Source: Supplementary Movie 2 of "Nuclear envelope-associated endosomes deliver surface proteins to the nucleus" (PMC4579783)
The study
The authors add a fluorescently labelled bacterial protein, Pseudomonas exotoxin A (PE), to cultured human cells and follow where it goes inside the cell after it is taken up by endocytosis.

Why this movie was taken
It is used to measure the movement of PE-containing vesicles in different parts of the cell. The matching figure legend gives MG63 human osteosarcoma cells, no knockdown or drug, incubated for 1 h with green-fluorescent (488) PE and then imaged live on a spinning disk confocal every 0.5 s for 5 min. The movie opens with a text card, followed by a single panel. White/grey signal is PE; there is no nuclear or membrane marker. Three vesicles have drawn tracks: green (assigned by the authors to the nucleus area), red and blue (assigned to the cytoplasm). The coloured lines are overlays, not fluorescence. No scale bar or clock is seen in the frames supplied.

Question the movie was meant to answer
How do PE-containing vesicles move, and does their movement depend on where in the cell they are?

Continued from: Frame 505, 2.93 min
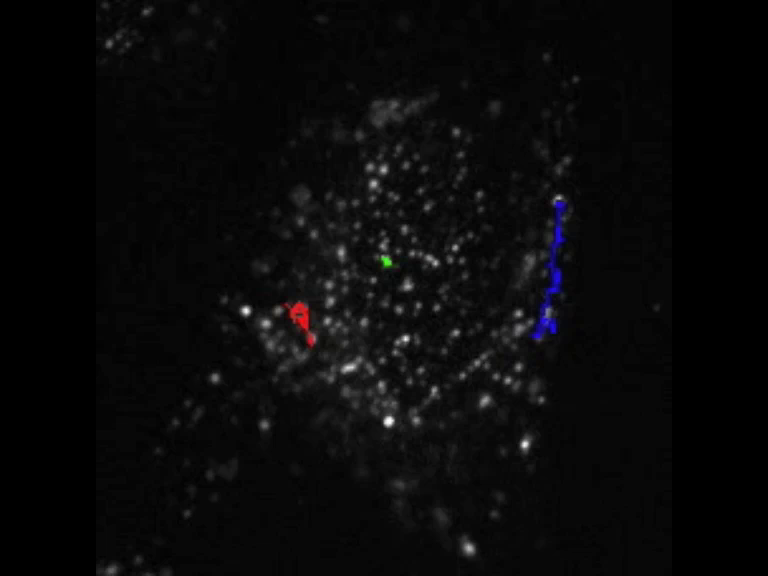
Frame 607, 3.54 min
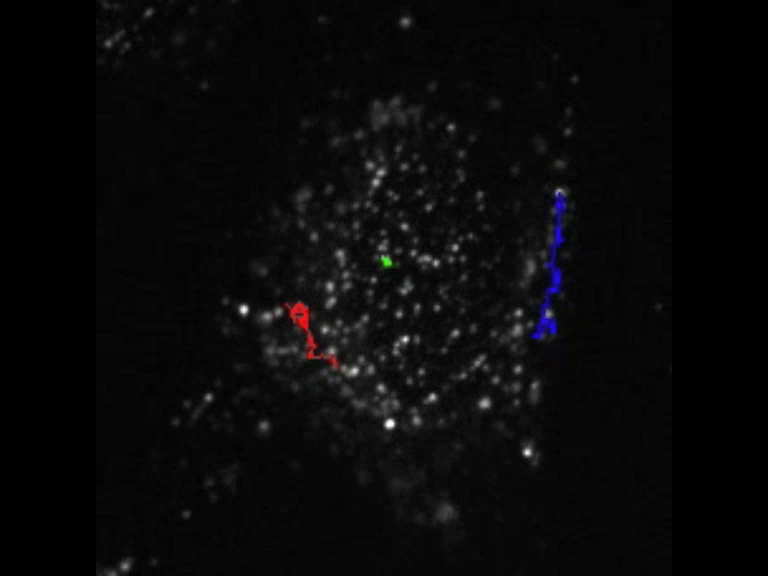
The cytoplasmic PE vesicle that escaped last time keeps travelling, but not straight: its track extends a little farther, pauses, then turns almost at a right angle and runs along the lower side of the presumed nucleus, slowing as it nears the crowded vesicle row. A stall followed by a sharp turn suggests its motors switched to a crossing microtubule, though being pushed around an obstacle is possible. The row it approaches breaks into separate puncta, then regroups, so the lining-up I noted earlier looks like transient clustering rather than fusion.

At the far margin, the other tracked vesicle makes short advances and then holds, while the bright vesicle lower down steps the opposite way and stops. Beyond the cell's lower end, two small vesicles meet, overlap briefly and part along one line: a sharp one moves steadily outward until it leaves view, the other inward to the cell edge. Opposite runs on one path fit vesicles driven by different motors along a shared microtubule or bundle.

The nuclear-area track still does not grow and most neighbours keep their pattern. Both tracked cytoplasmic vesicles have now made sustained excursions while this one has made none, which fits tethering but remains a comparison of only three.

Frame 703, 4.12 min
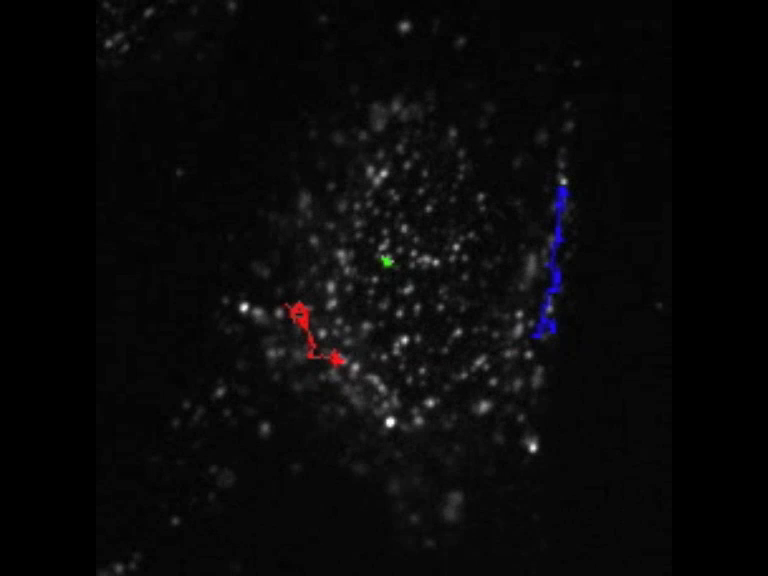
The escaped cytoplasmic PE vesicle has become confined again, so mobility is a state a vesicle enters and leaves. After its sharp turn it makes short sideways steps early on, then its track only thickens into a second patch beside the presumed nucleus. Loss of motor engagement or trapping among the crowded vesicles there could both hold it. In the adjacent row, puncta separate and then some line up again as an arc, consistent with repeated transient clustering.

At the far margin, the other tracked vesicle makes only a small advance in its usual direction. The bright vesicle lower down had not finished its run as I thought: it steps farther away, holds, then reverses near the end, well beyond any shared drift. Opposing motors on one cargo would explain this, though switching microtubules is possible.

The nuclear-area track still does not grow, and most neighbours keep their pattern, although one of a central pair just below it slides off its companion by about two vesicle widths. The new patch shows that confinement near the presumed nucleus can also follow a run, without proving envelope attachment.

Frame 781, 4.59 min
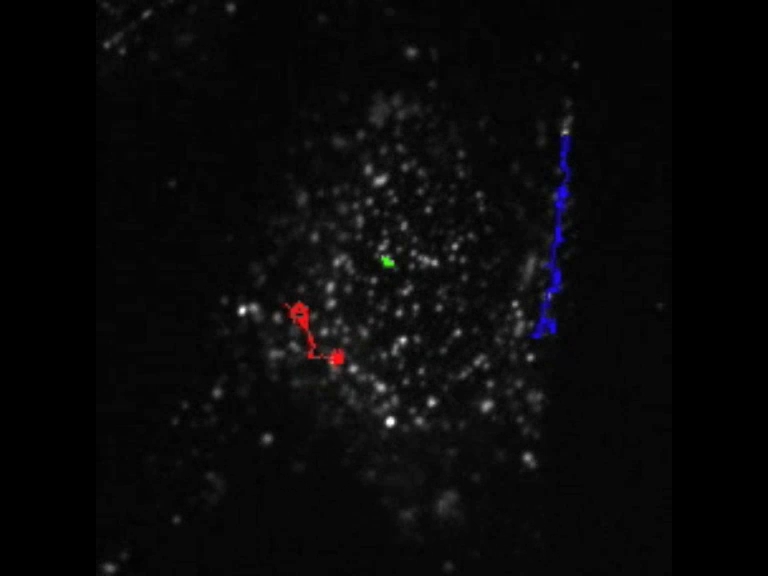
The tracked cytoplasmic vesicle at the far margin makes another sustained run, always in the same direction. Its track lengthens steadily behind the bright PE punctum and barely grows at the end, as the punctum closes on the file of small vesicles noted earlier ahead of it. Following their line strengthens the case for a shared microtubule track, with one motor type probably dominating on this cargo. Late in the interval a second, untracked vesicle sets off the same way along the flank of the presumed nucleus.

The bright vesicle lower on this margin finishes its brief reversal about midway, then turns back and travels away again. Repeated switching favours opposing motors on one cargo, although changing tracks remains possible. Beyond the cell's upper end, an isolated vesicle moves toward the cell, mostly late in the interval.

The other tracked cytoplasmic vesicle stays confined in its second patch. The nuclear-area track gains one small step, less than a vesicle's width, and some upper central puncta draw together into one elongated spot, so slight movement and local rearrangement continue there. The marginal run widens the contrast in distance travelled, while the equally stalled cytoplasmic vesicle again shows that confinement is not unique to the nuclear area.

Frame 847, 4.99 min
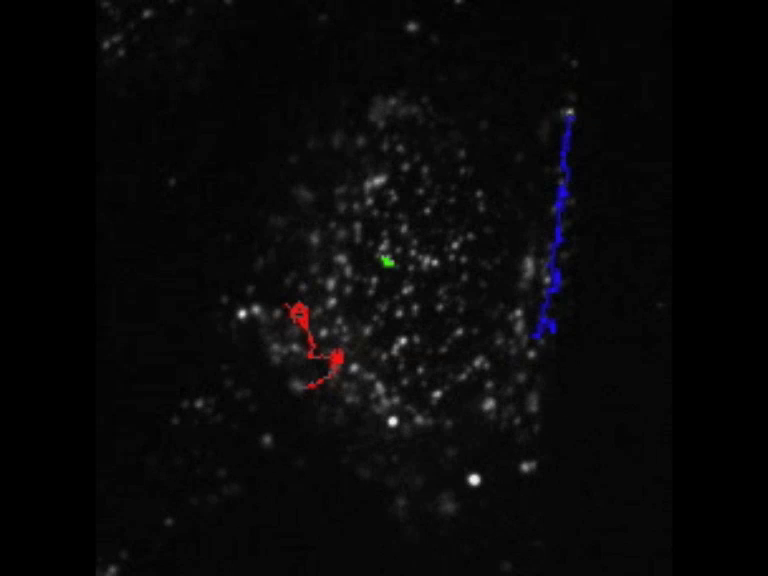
The trapped cytoplasmic PE vesicle escapes a second time, so its confinement beside the presumed nucleus was another reversible pause. After holding at the start, it leaves the patch sharp and bright, curves quickly outward through the lower cytoplasm, then slows while blurring into a haze, so it is probably also moving out of the focal plane and any slowing is less certain than the run. Motors re-engaging on another microtubule, or release from a local obstacle, would explain the escape; heading away from the presumed nucleus fits a kinesin, but microtubule polarity is unknown.

At the far margin, the other tracked vesicle keeps creeping forward through the interval, still without turning back. The isolated vesicle beyond the upper end, which had approached the cell, moves away again. Below the cell, one vesicle separates from a hazy companion and ends sharp and very bright, probably by entering focus rather than gaining toxin; a smaller one travels outward.

The nuclear-area track changes very little, and most neighbours hold position. Both tracked cytoplasmic vesicles alternate runs and pauses, while this one has made no run. That pattern fits tethering at the envelope, but without a nuclear marker or a larger sample, thin surroundings or lack of motor engagement could explain it equally well.

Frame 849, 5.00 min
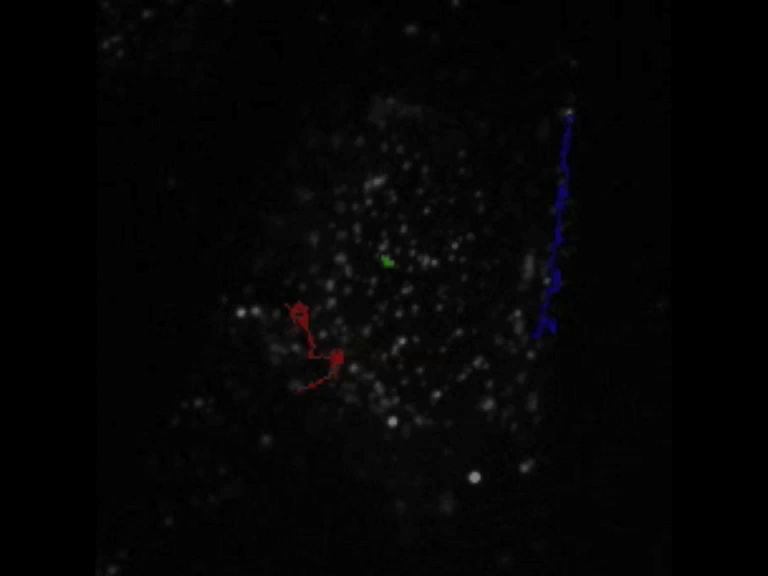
The vesicles scarcely move in this last instant. The escaped cytoplasmic PE vesicle has become a broad haze, and its track gains at most one short extension along the same curve, too little to tell a motor-driven step from jiggling or from uncertainty in following a blurred vesicle. The other tracked cytoplasmic vesicle holds at the end of its marginal path, and the nuclear-area track does not grow, its neighbours keeping their pattern. The uniform dimming is a fade-out, not loss of PE.

Overall, the two tracked cytoplasmic vesicles alternate pauses with long excursions, while the nuclear-area vesicle stays confined throughout. Its neighbours mostly do the same, with a few hops. This fits location-dependent mobility, probably through tethering at the nuclear envelope. Without a nuclear marker, stillness cannot prove attachment, and nothing here shows PE entering the nucleus.

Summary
MG63 cells hold endocytosed PE in many separate vesicles, which alternate between pauses and runs, as expected of cargo that engages motors intermittently on microtubules. When the cell appears (0.49-0.51 min), roughly two hundred vesicles crowd its centre and cytoplasm.

One tracked cytoplasmic vesicle lingers at the cell margin, then runs along it by 1.42 min. It repeatedly pauses and resumes in the same direction, with another long run by 4.59 min. The other stays confined until it escapes by 2.93 min. It turns sharply by 3.54 min, is held in a second patch through 4.59 min, and leaves again by 4.99 min, blurring out of focus. Microtubules and motors probably drive these runs, but neither is labelled.

The nuclear-area vesicle stays within a patch less than two vesicle widths across to 5.00 min, and most neighbours keep their pattern. A few hop, by about four vesicle widths at 1.78-2.19 min and three at 2.54-2.93 min. Tethering at the nuclear envelope could hold the rest. The times are frame labels that include the title card; if the images span the stated five minutes, one label minute is about 1.1 real minutes.

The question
Answered for movement, not for attachment. PE vesicles move in stop-and-go fashion, and mobility differs with place. The marginal track ends about 30 vesicle widths from its start, whereas the nuclear-area track hardly grows. The untracked vesicles agree: over about 24 s, a typical vesicle over the presumed nucleus shifts 0.4 times as far as one in the surrounding cytoplasm (about 100 and 230 tracked segments, after removing drift). Long displacements occur in about 2% of central and 20% of cytoplasmic segments. The same research group reports nuclear-located PE endosomes moving three times slower on average, with a few crossing the nucleus and stopping abruptly (PMC6721735).

Cytoplasmic vesicles also stay still: one tracked vesicle was confined for about half the movie, and a very bright one at the lower cell edge is near the same place at 0.51 and 5.00 min. Location therefore does not fully set mobility. This is one cell with a nuclear outline judged by eye. The paper's lamin-stained Movie 1 shows PE vesicles lying along the underside of the nucleus, so the central layer could be attached or squeezed there. PE entry into the nucleus is not shown.

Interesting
1. The same cell edge carries traffic both ways. The tracked marginal vesicle advances in one direction, a bright one lower down travels mainly the opposite way with a brief reversal (4.12-4.59 min), a small vesicle farther along runs inward and two then run outward (1.42-2.19 min), and two cross below the cell (2.93-3.54 min). They may carry different motor sets or follow oppositely oriented microtubules. The movement is clear, its cause a guess. Imaging microtubules with EB3 while inhibiting dynein or depleting kinesin-1 would separate these.

2. PE vesicles line up or touch, then separate: the row beside the presumed nucleus regroups (2.93-4.12 min), and a bright pair closes and reopens (1.42-2.19 min). This could mean brief contacts or shared tracks rather than fusion. I am moderately sure, since overlap in depth looks similar. Fast three-dimensional imaging of two differently labelled PE pools would test for content mixing.

3. Many central vesicles, not only the tracked one, keep their arrangement, suggesting a shared restraint that occasional vesicles escape. The stillness is fairly certain, the anchor unknown. Depleting SUN1 or SUN2 lowers nuclear accumulation of PE (PMC6721735); tracking every vesicle after that depletion, with a live lamin marker, would show whether it also frees them, or whether thin cytoplasm alone confines them.

